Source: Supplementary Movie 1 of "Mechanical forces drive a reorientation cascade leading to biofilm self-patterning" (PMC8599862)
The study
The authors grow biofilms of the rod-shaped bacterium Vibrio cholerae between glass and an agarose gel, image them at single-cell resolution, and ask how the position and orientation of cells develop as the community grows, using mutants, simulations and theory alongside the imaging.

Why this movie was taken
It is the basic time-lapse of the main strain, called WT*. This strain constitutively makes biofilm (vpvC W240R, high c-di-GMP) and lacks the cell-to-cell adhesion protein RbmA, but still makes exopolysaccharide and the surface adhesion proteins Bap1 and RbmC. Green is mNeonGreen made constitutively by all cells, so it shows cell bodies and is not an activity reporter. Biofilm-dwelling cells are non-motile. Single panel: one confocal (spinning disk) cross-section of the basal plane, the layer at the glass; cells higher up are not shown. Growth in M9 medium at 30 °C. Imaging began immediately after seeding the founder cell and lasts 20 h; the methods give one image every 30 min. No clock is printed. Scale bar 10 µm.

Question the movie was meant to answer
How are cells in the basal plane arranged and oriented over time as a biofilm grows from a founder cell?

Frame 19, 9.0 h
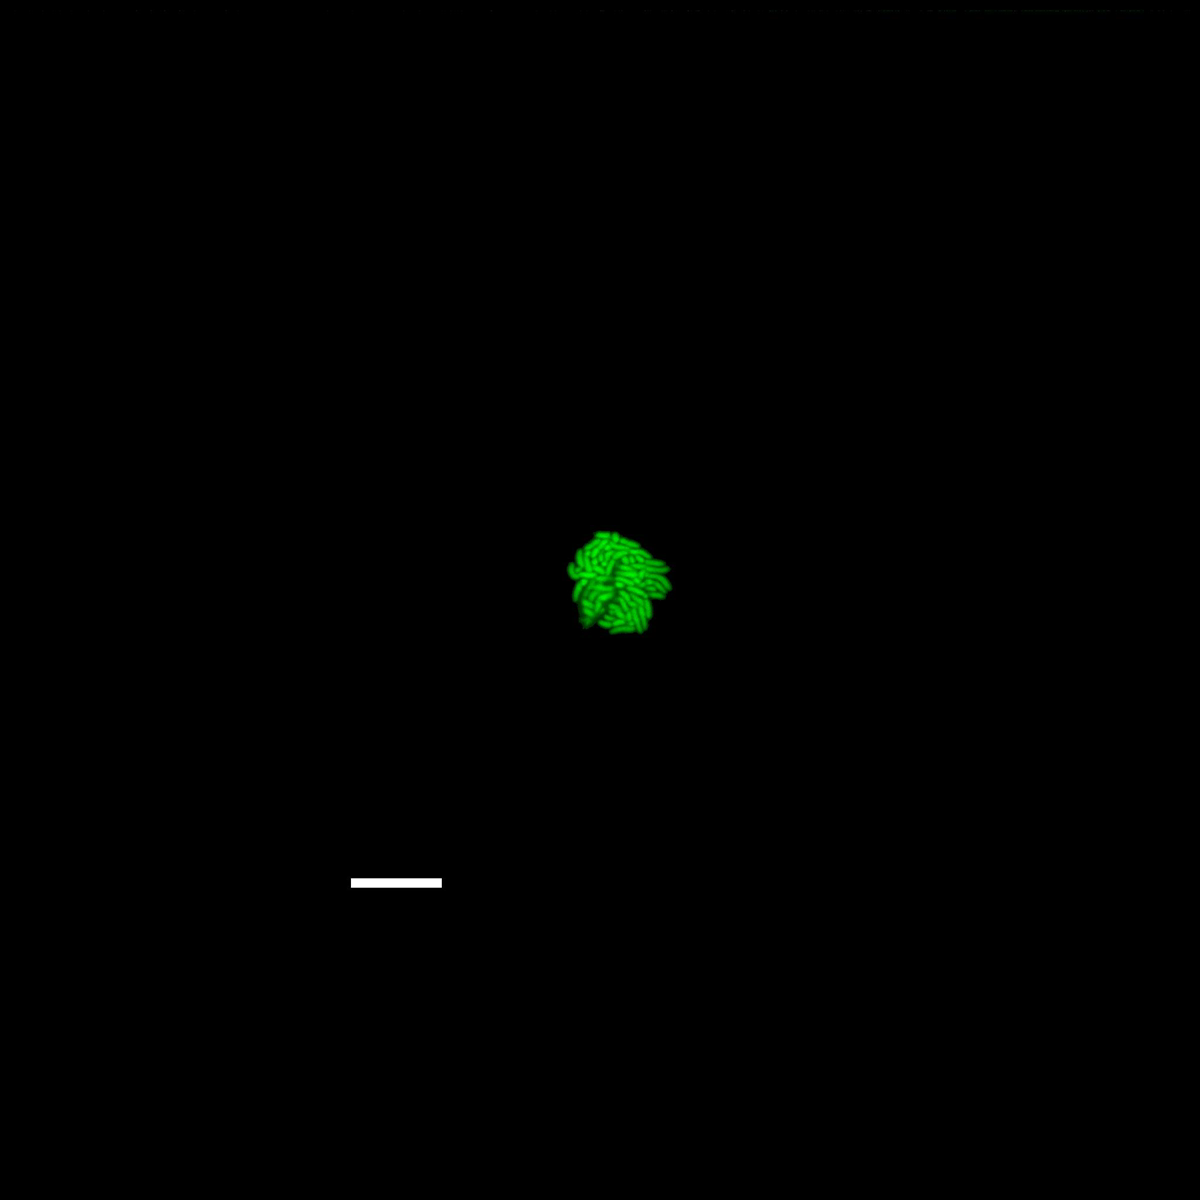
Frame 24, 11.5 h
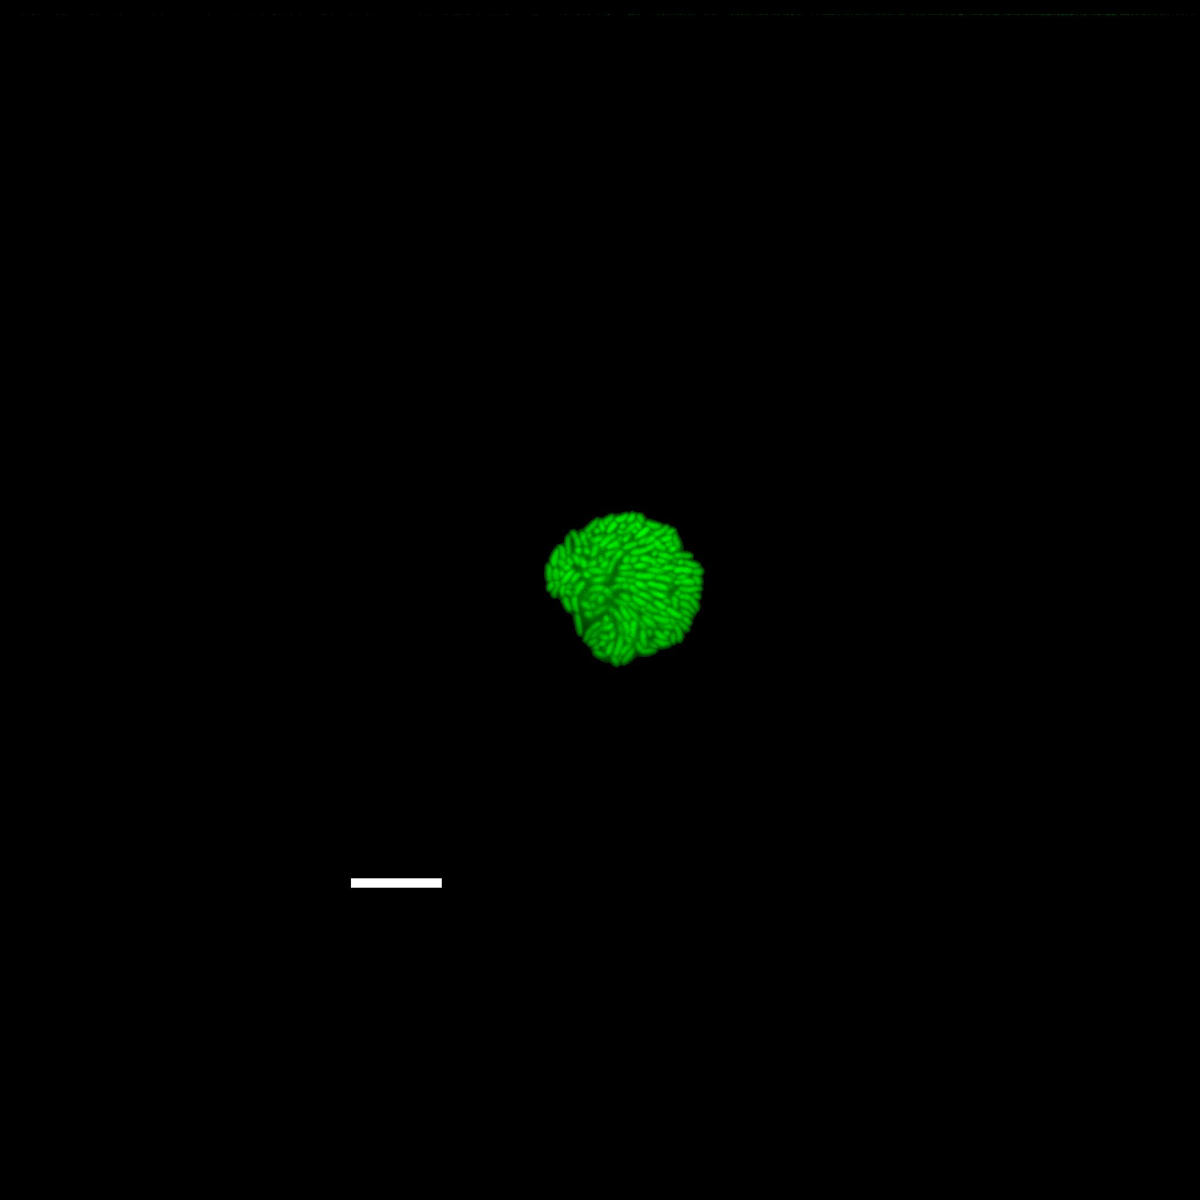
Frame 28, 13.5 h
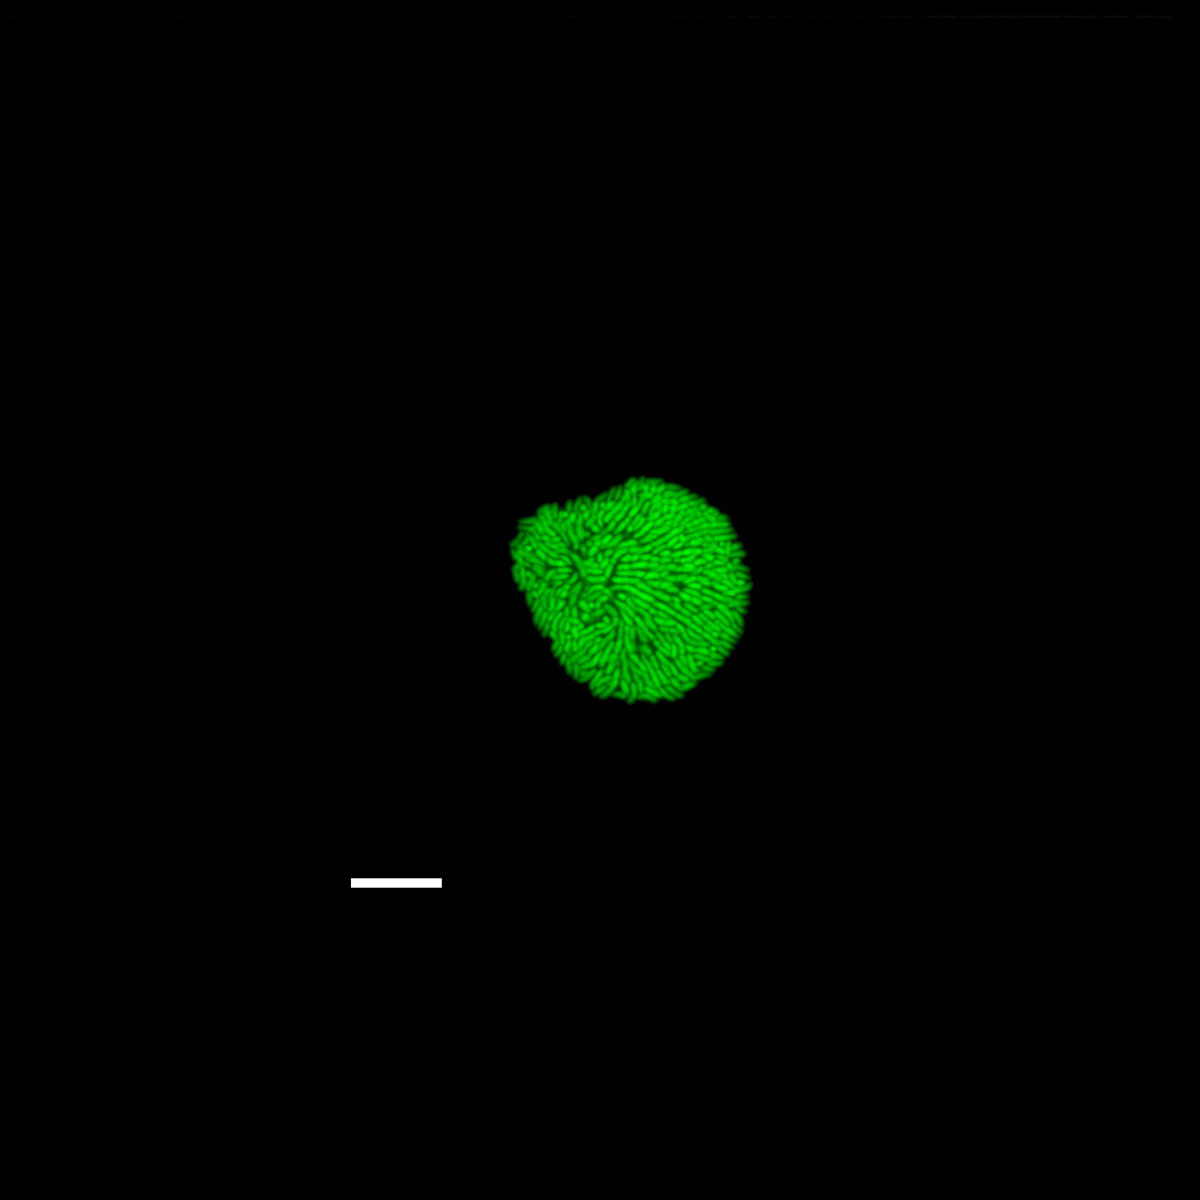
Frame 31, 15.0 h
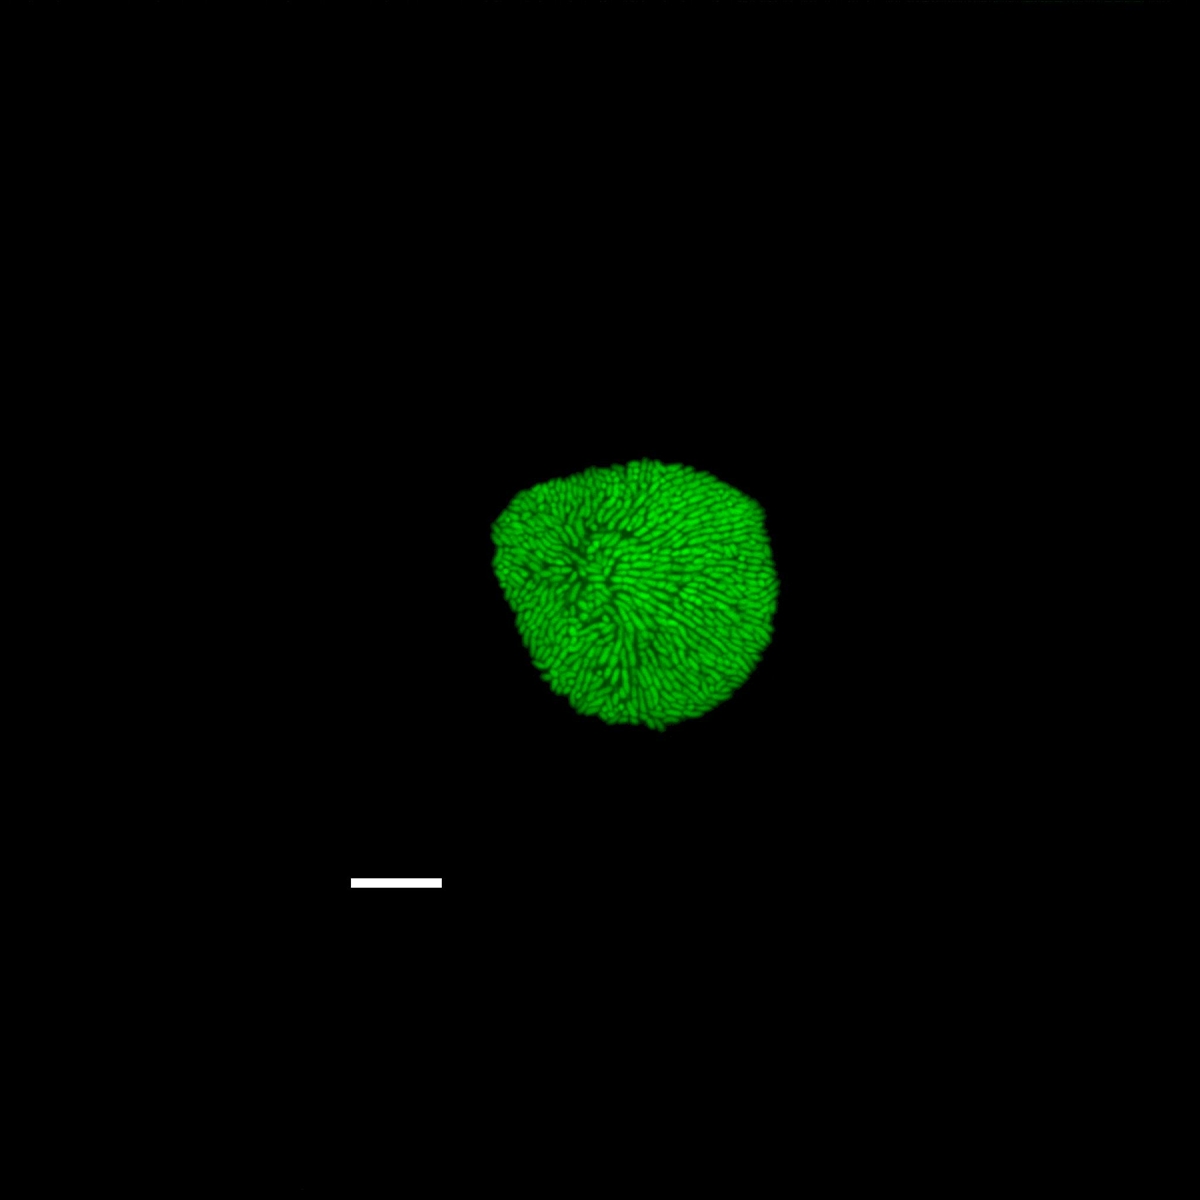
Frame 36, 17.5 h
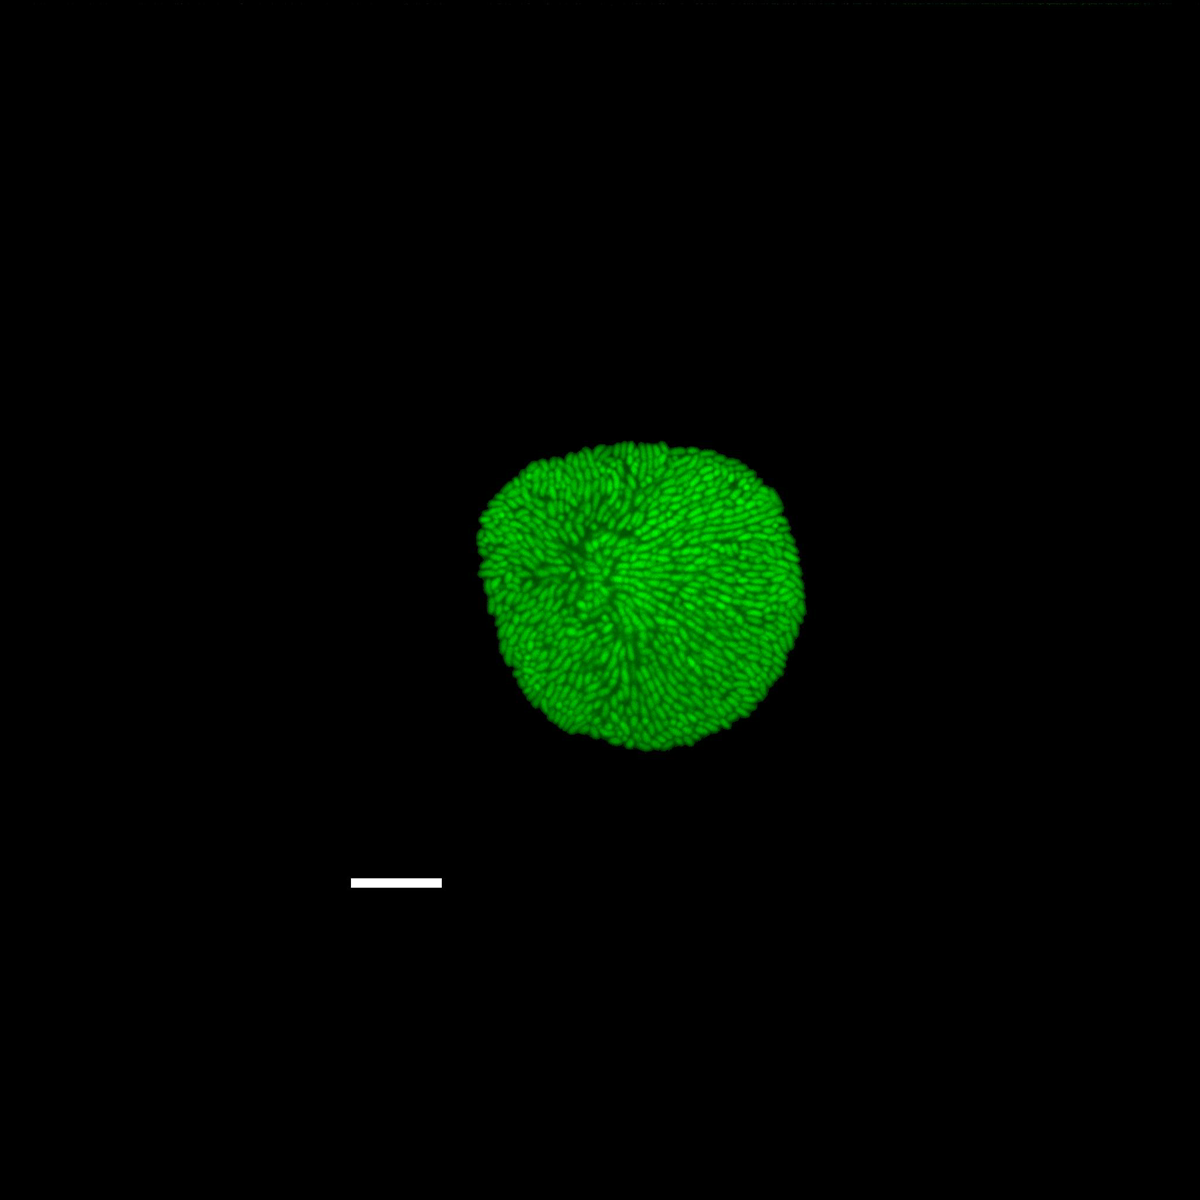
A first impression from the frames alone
The basal area grows roughly exponentially while only a narrow rim moves, so the rim may be fed from the layers above. Seen: the notes measure 2.3-fold area growth in 9–11.5 h and again in 11.5–13.5 h, then 22% in the next half hour. During this, nearly all in-plane motion lies within about 3.5 µm of the rim. Excluding the near-duplicate step at 10.5–11 h, both intervals are about 2 h of growth, so the doubling time is about 1.7 h in each. Established: a growing band of fixed width supplied only by its own cells gives steady rim speed, not exponential area growth. Inference: either the band's cells were growing unusually fast (about 1 h doubling), or cells made in overlying layers were entering at the edge, like a tread rolling over onto the glass. Landing cells would also explain why the outermost micron lacks radial order while rods 2–3 µm behind have it.

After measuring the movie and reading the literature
Biofilm edge spreads while its interior stays still
As this cholera biofilm spreads on glass, its interior stays nearly still while a strip a few micrometres wide carries the edge outward; whether cells dropping in from above help to feed that strip could not be tested in this movie, and the authors' own flow data show no sign of it.

Where the new rim cells come from was not seen: no available movie gives lineages or heights, so the first reader's proposal that cells roll down from above could not be tested directly. What can be checked is the observation and the growth budget.

The observation holds in this one biofilm. Area rose 2.19-fold from 9 to 11.5 h, 2.24-fold from 11.5 to 13.5 h and 21% in the next half hour. In all 6 steps from frame 23 to 29 the rate was about 0.4 per hour; it then fell abruptly to roughly linear spread. While the edge advanced about 1 µm per frame, texture 4-6 µm behind it moved 0.1 µm or less. Synthetic controls show that uniform stretching of a 3.5 or 5 µm band would have been detected. The real motion is more concentrated, but only about 55 of 305 patches 1.5-3 µm from the edge could be matched in frames 27 to 28.

The budget is ambiguous. The authors' cell counts give about 0.6 per hour for the whole colony. A 5-µm growing rim never needs more than that (0 of 15 steps), and a 4-µm rim needs it in 2 of 16. Against this, the zone 3-5 µm behind the edge hardly stretches, so growth may sit further out; a 3-µm rim exceeds 0.6 in 4 of 16 steps and a 2-µm rim in 8 of 16. Poor matching near the edge and irregular frame spacing (near-duplicates) make these thin-band values unsafe, and a rim doubling near one hour would be ordinary.

Movie 3 repeats the still core and moving rim. Its 4-5 µm budgets stay below 0.6 in 9 of 10 samples, but its 3-µm budget exceeds it in 2 of 10 and its 2-µm budget in 7 of 10. Thus it does not exclude supply either.

The strongest evidence against landing cells is the authors' own: their velocity field in height is horizontal at the glass and outward-and-up above, without descent near the rim, and their kymograph shows tracks moving outward and then stopping. Both come from other colonies, and the field is preliminary. The lack of radial order at the extreme edge needs no landing either: simulated E. coli colonies show azimuthal outer cells.

I favour in-plane growth, perhaps faster at the rim, and leave about 13-15% for landing cells. The still core and moving rim are the paper's own result (Fig. 2); only the area curve and budget are added here. Imaging the rim in 3D every few minutes would settle it.

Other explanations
1) Cells from upper layers enter at the rim (first reader): about 15%. For: thin-band exceedances (D=2, 8 of 16 steps; D=3, 4 of 16) and many unmatched cells in the outer 3 µm; in Movie 3, D=2 exceeds 0.6 in 7 of 10 samples and D=3 in 2 of 10. Against: no descent in the authors' r-z field, which is preliminary, averaged and from another colony. A search for faint precursors outside the edge was negative in steps with real motion but cannot exclude landing, because optical section and display threshold hide them. 2) Faster growth of rim cells: at D=3 the peak need of 0.76 per h is a doubling of about 55 min; plausible, not measured; may add to the best reading. 3) Frame timing: near-duplicates, and edge speed and interior decorrelation dropping together after frame 29, mean rates in frames 21-29 may be inflated; about 25% as a contributor. 4) Focus drift: unlikely, interior stays registered.

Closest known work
PMC8599862 (source; opened): same strain, same still core and moving rim, measured rim growth rate and r-z flow. Left as new: only the area curve and band budget for this one movie. PMC6411370 (simulated and real E. coli colonies; opened in passages): a thin in-plane peripheral zone governs radial growth, velocity vertical inside and planar at the edge, outermost cells azimuthal with radial order behind; differs in organism, matrix and a band of about 100 µm. PMC12106844 (abstract opening only): linear radial expansion set by verticalization of interior cells. Qin et al., Science 2020 is cited by the authors for light-sheet imaging; not found in search, so any fountain-flow link is an untested lead.

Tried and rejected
Cell segmentation merged neighbours (only 15-137 objects in the four frames printed), so a check was discarded. Unmasked matching locked onto the colony outline and was replaced by masked correlation, decoys and synthetic controls. Overlays suggested a new row added outside stationary cells; not accepted, since matched patches 0.5-1.5 µm from the edge mostly moved 0.8-1.4 µm, though decoy matching there is high (0.5-0.6 at 0.5-1 µm), so this is not proof of motion either. Movie 3 frame 78 exceeds 0.6 for D=2-5 (1.34, 0.83, 0.68, 0.67) but matching had collapsed near the rim (0.20-0.44); it is counted above, not trusted.

